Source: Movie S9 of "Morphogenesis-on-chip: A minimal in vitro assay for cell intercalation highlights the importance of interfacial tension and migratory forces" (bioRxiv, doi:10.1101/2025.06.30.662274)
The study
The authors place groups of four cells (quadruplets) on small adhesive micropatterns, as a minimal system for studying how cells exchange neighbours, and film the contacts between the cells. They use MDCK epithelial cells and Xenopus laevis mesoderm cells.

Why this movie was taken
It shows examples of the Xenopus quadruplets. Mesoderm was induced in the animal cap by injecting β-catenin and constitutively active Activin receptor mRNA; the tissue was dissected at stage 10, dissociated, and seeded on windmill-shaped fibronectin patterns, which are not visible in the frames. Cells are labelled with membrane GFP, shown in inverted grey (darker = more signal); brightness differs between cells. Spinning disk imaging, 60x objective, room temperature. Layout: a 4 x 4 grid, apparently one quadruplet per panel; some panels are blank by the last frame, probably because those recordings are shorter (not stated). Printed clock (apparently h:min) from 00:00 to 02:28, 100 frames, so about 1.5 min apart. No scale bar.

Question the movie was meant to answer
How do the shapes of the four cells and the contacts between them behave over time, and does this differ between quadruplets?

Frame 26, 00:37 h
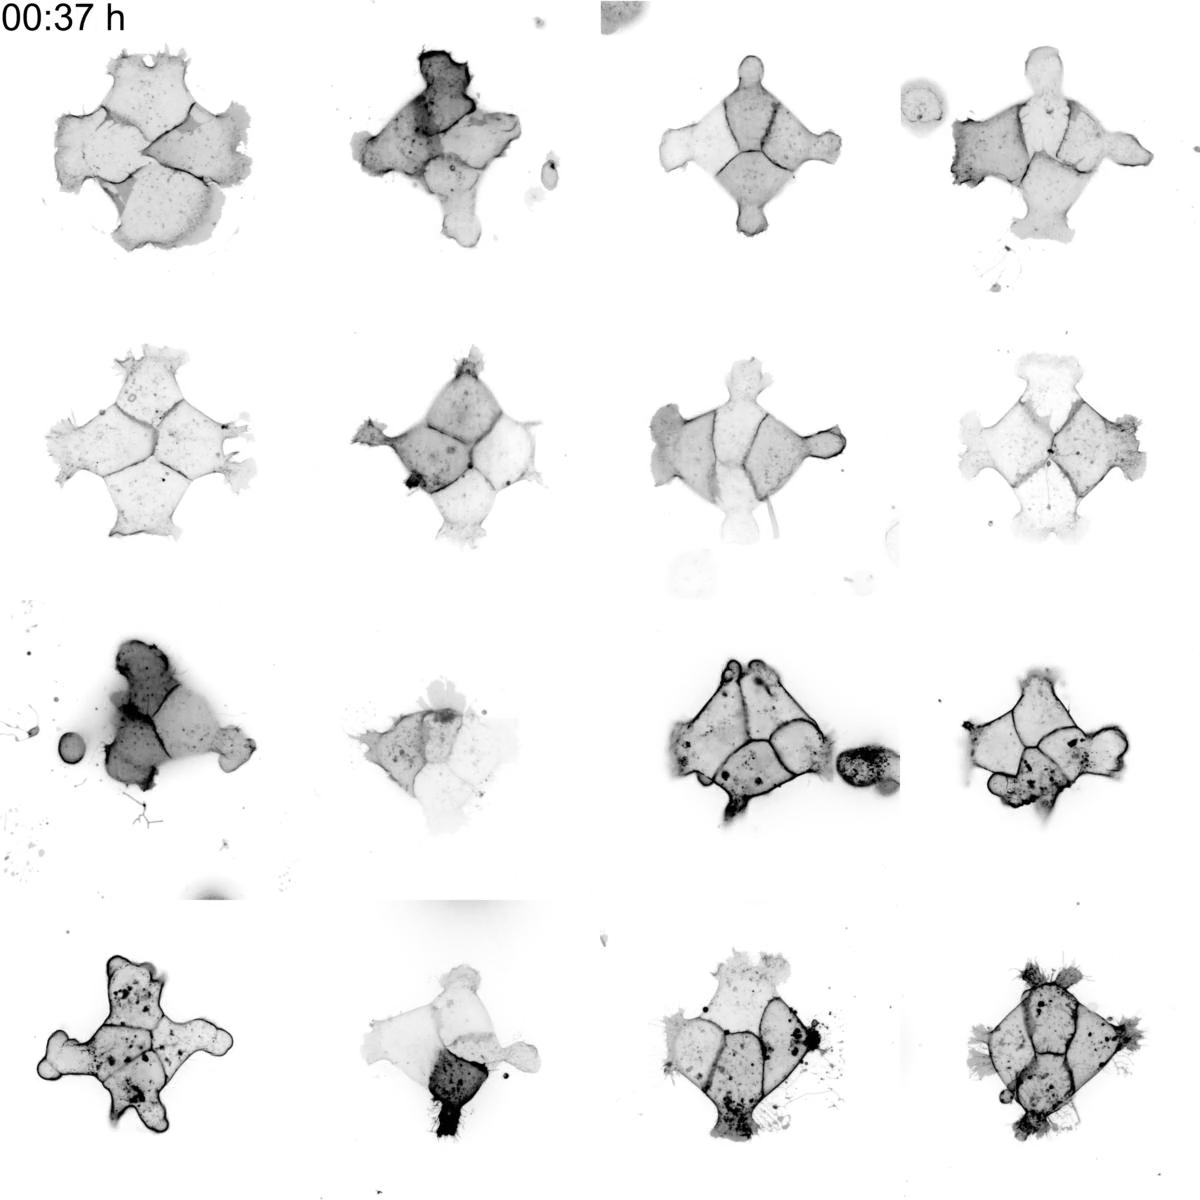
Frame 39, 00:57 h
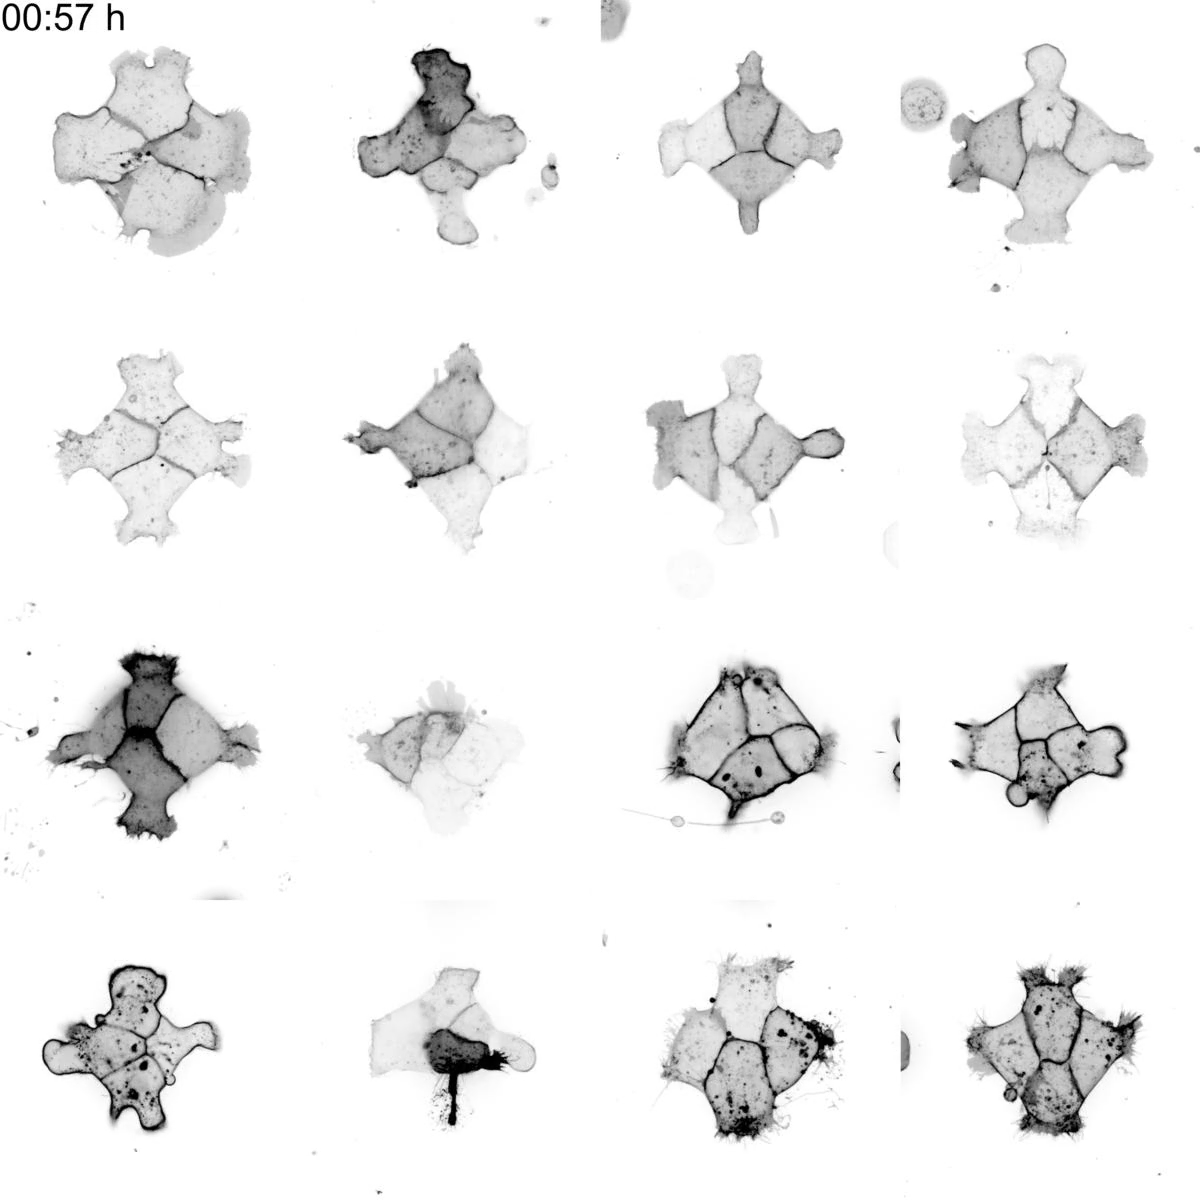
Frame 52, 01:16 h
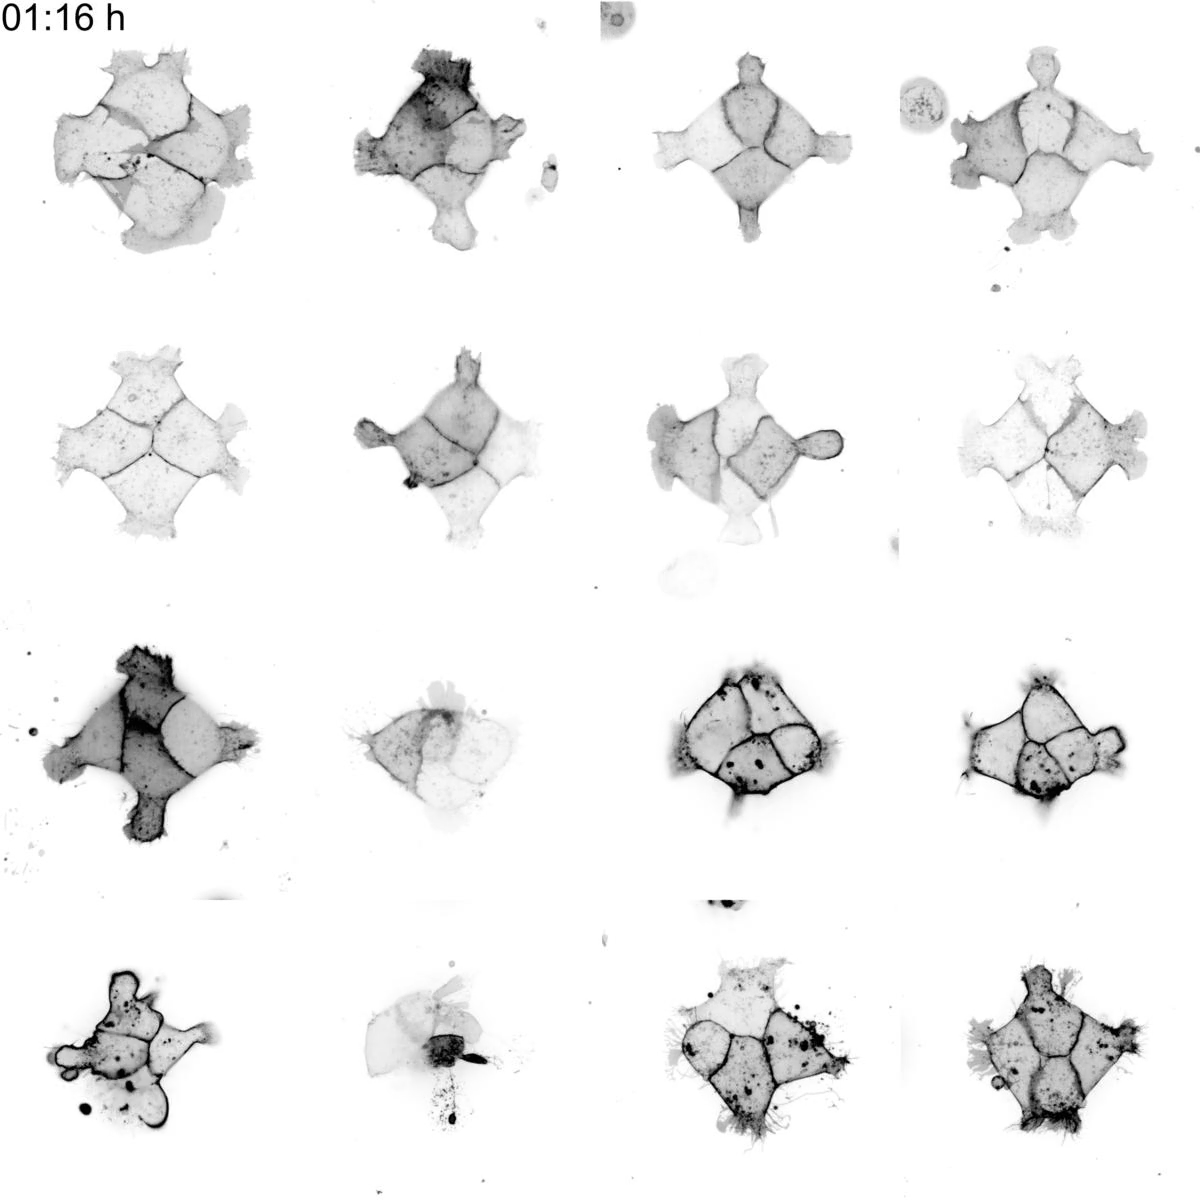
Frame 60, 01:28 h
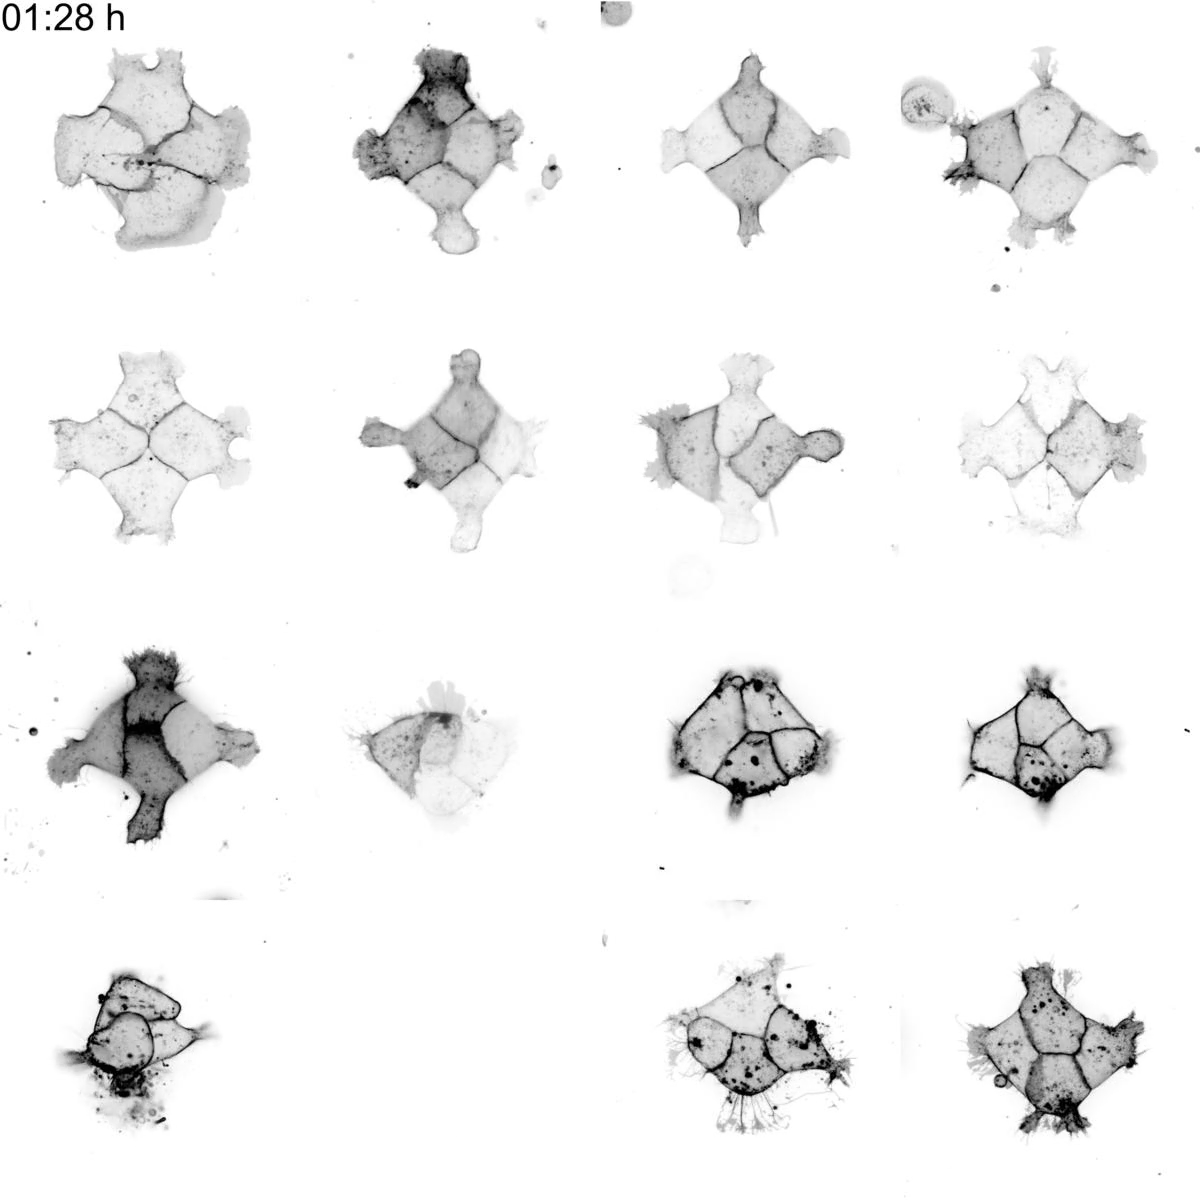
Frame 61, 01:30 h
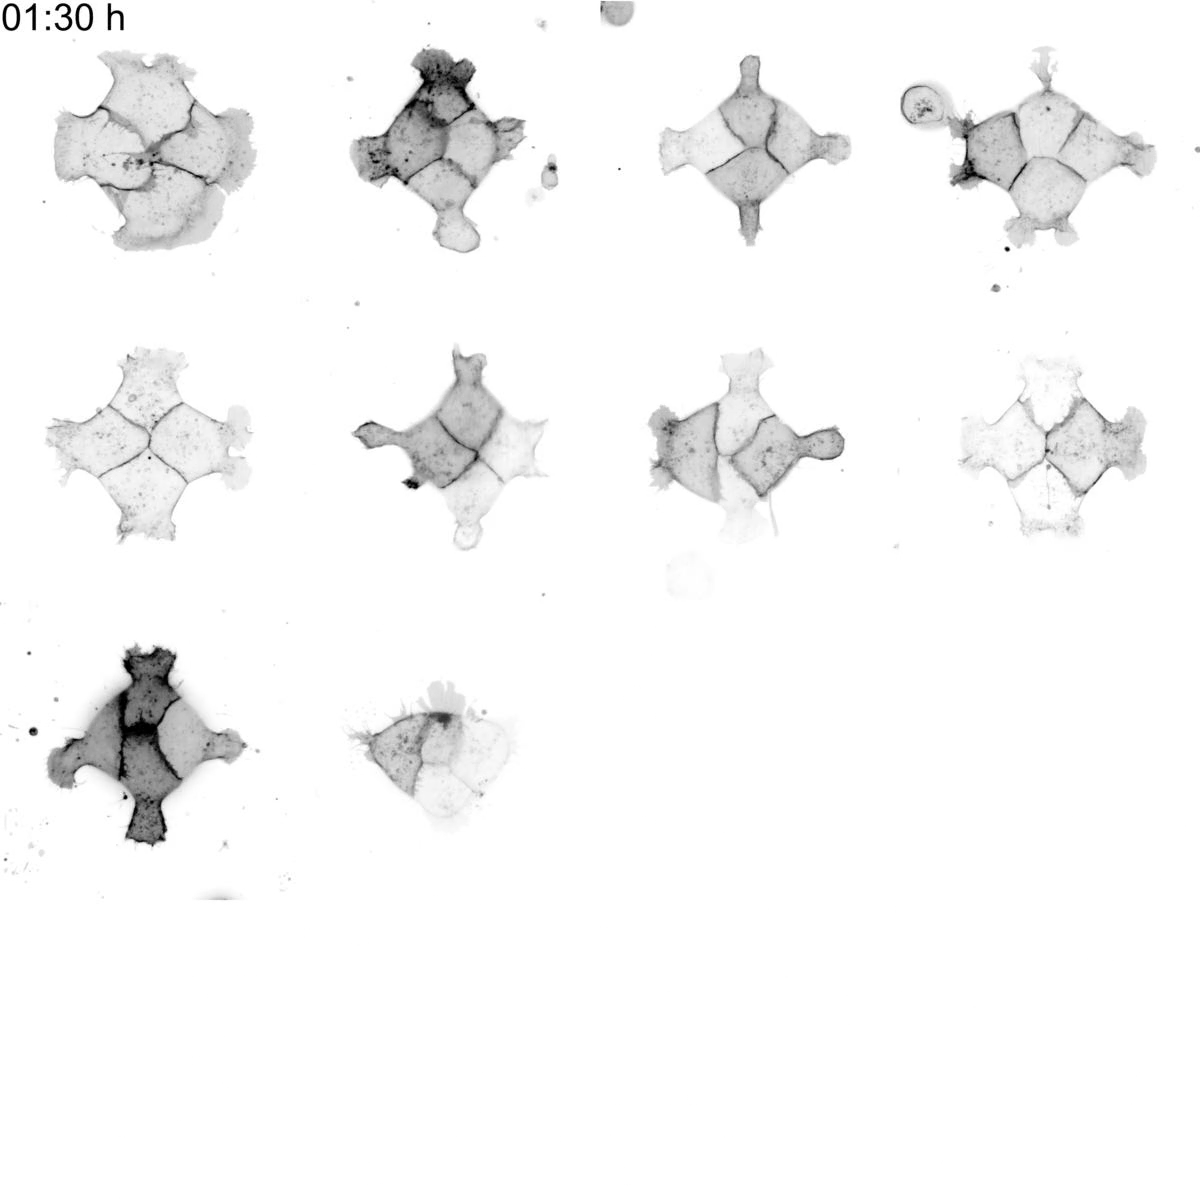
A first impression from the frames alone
One cell translocates sideways along or over its neighbour, trailing a thread, and then collapses. Seen: the strongly labelled cell extends an arm across the region of its right neighbour from about 00:43. Its body follows, and its old lower arm thins to a beaded thread by 00:54-01:12. The quadruplet changes pairing at the same time. At 01:16-01:19 the cell collapses to a remnant and the right neighbour can no longer be identified. Inference: this exchange could be driven by a cell crawling on another cell rather than by shrinkage of a junction, a route distinct from a classical T1. The collapse may be rupture of an over-extended cell, or the two cells may have damaged each other or fused.

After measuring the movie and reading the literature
A frog cell invades its neighbour, then the group collapses
In one of 16 filmed groups of four frog mesoderm cells, a bright cell extended into its neighbour's space and left its old foothold on a thread, but the central contact had already become short before its body moved, and whether it passed under, beside or over the neighbour cannot be decided from one focal plane.

The deciding test, a z-stack showing which cell lies on top, cannot be run on this file, and the full sequence was seen in one of 16 quadruplets. What follows is a reading of one case.

The event is largely as the first reader described. The bright lower cell reaches into its right neighbour's territory, its body follows, its old arm is drawn into a thread, and the group then comes apart. Its right tip moves from x=488 to 524 between frames 29 and 45; its body stays put to frame 34, then shifts about 30 pixels by frame 42, starting in the same interval in which the old arm thins from 18 to 12 pixels. The reader missed an aborted excursion at frames 15-16, and the right neighbour is still visible, rounded, at frame 52.

The proposed mechanism fares less well. The left-right contact, about 24 pixels at the start, was near zero by frames 23-25, and the top and bottom cells met at about frame 27, before the body moved (by eye, +/-3 px). That is the order of an ordinary T1. It does not prove cause: the contact partly reopened around frame 17, and the first excursion preceded its final loss, so protrusion may have helped.

Whether the cell went under, beside or over its neighbour is open. After everything had retracted, bright residue stayed in focus where it had been: 15 of 15 of the brightest pixels lay inside its footprint. But these are mainly one speck near the inner end of the arm, so contact with glass is supported there only. Fibres stranded during the first excursion also stayed in focus inside the neighbour's outline.

The collapse looks more like detachment than fusion. A blurred patch over the left cell fades in four frames. Against this, the left cell stays brighter (16 to 42-45), and the left-plus-top window ends at 230k instead of 145k; the mask grew as the top cell rounded into it, and the gain is far below the bright cell's 500-700k. Partial transfer is therefore not excluded, and lysis cannot be separated from lift-off.

Of four other panels enlarged, one shows a similar invasion without collapse at that time and one loses a cell abruptly without invasion. Sampled frames of two MDCK movies show none, which does not test Xenopus.

The preprint says generally that cells crawl on matrix and on other cells; I found no description of this event. Trace T17 may plot it up to 51 minutes, but differs from my estimates at 10-24 minutes. Figures 1-3 and 5 were not opened. Mesoderm cells moving over each other, walk-past on adhesive tracks and retraction fibres are known. What remains is a single illustrative case.

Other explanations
(1) B crawled over R's upper surface and this drove the exchange (the reader's idea): about 12%. For: B is seen within R's area and the early excursion precedes final loss of the contact. Against: residue and fibres in the basal plane, contact already short before the body moved. Partial overlap above R at the outer arm is not excluded.

(2) Passive recoil: B's old arm fails and its body is pulled to its other anchor. About 40% as a contributor, compatible with the best explanation. For: body jump and arm thinning share the interval 34-35. Against as sole cause: the arm was extending again from frame 30.

(3) B fused with, or was partly taken up by, L: about 10%. For: the lasting rise in L (16 to 42-45) and in L+T (145k to 230k). Against: the gain is about 85k against 500-700k in B, the mask grew, T's grey level is unchanged (18-30 before, 25 after), and the patch over L faded.

(4) Lysis of B or R instead of lift-off: about 25%; not separable at 1.5 min and one plane.

(5) Focus or display artefact for the whole event: under 3%; residue stays sharp and all frames differ.

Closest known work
Nearest: the source preprint 10.1101/2025.06.30.662274 (opened): same assay, with exchanges attributed to tension plus migration; it does not describe this case in the passages read.

PMC8553573 (opened, matching passages): says Xenopus trunk mesoderm cells migrate over each other and that explant mesoderm retracts late. Same tissue and kind of behaviour; differs in being explants without a four-cell exchange.

PMC5161303 (opened, matching passages): model of cells colliding on adhesive stripes; walk-past is one outcome (about 2% of neural crest pairs in the experiments it cites). Differs in being a two-cell model.

PMC9786993 (opened, matching passages): retraction fibres and migrasomes behind migrating cells; explains the thread and beads in kind; migrasomes are not shown here.

PMC8265563, PMC11360141, PMC6115189: search abstracts only.

Left as new: only one filmed example in which such an invasion follows a T1 on a confined pattern and precedes collapse of the group.

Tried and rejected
Fusion by integrated intensity: not supported as a full merger, but not cleanly excluded, because L and the L+T window end higher than before. Repeated frames: none. Cell-over-cell route by position of residue: disfavoured at the inner arm only. Reading R's signal through B: impossible because of saturation. Matching to a published trace: inconclusive, with a mismatch at 10-24 min. Row 1 panel 4 and row 2 panel 3 change or lose arms without such a translocation in the frames viewed.

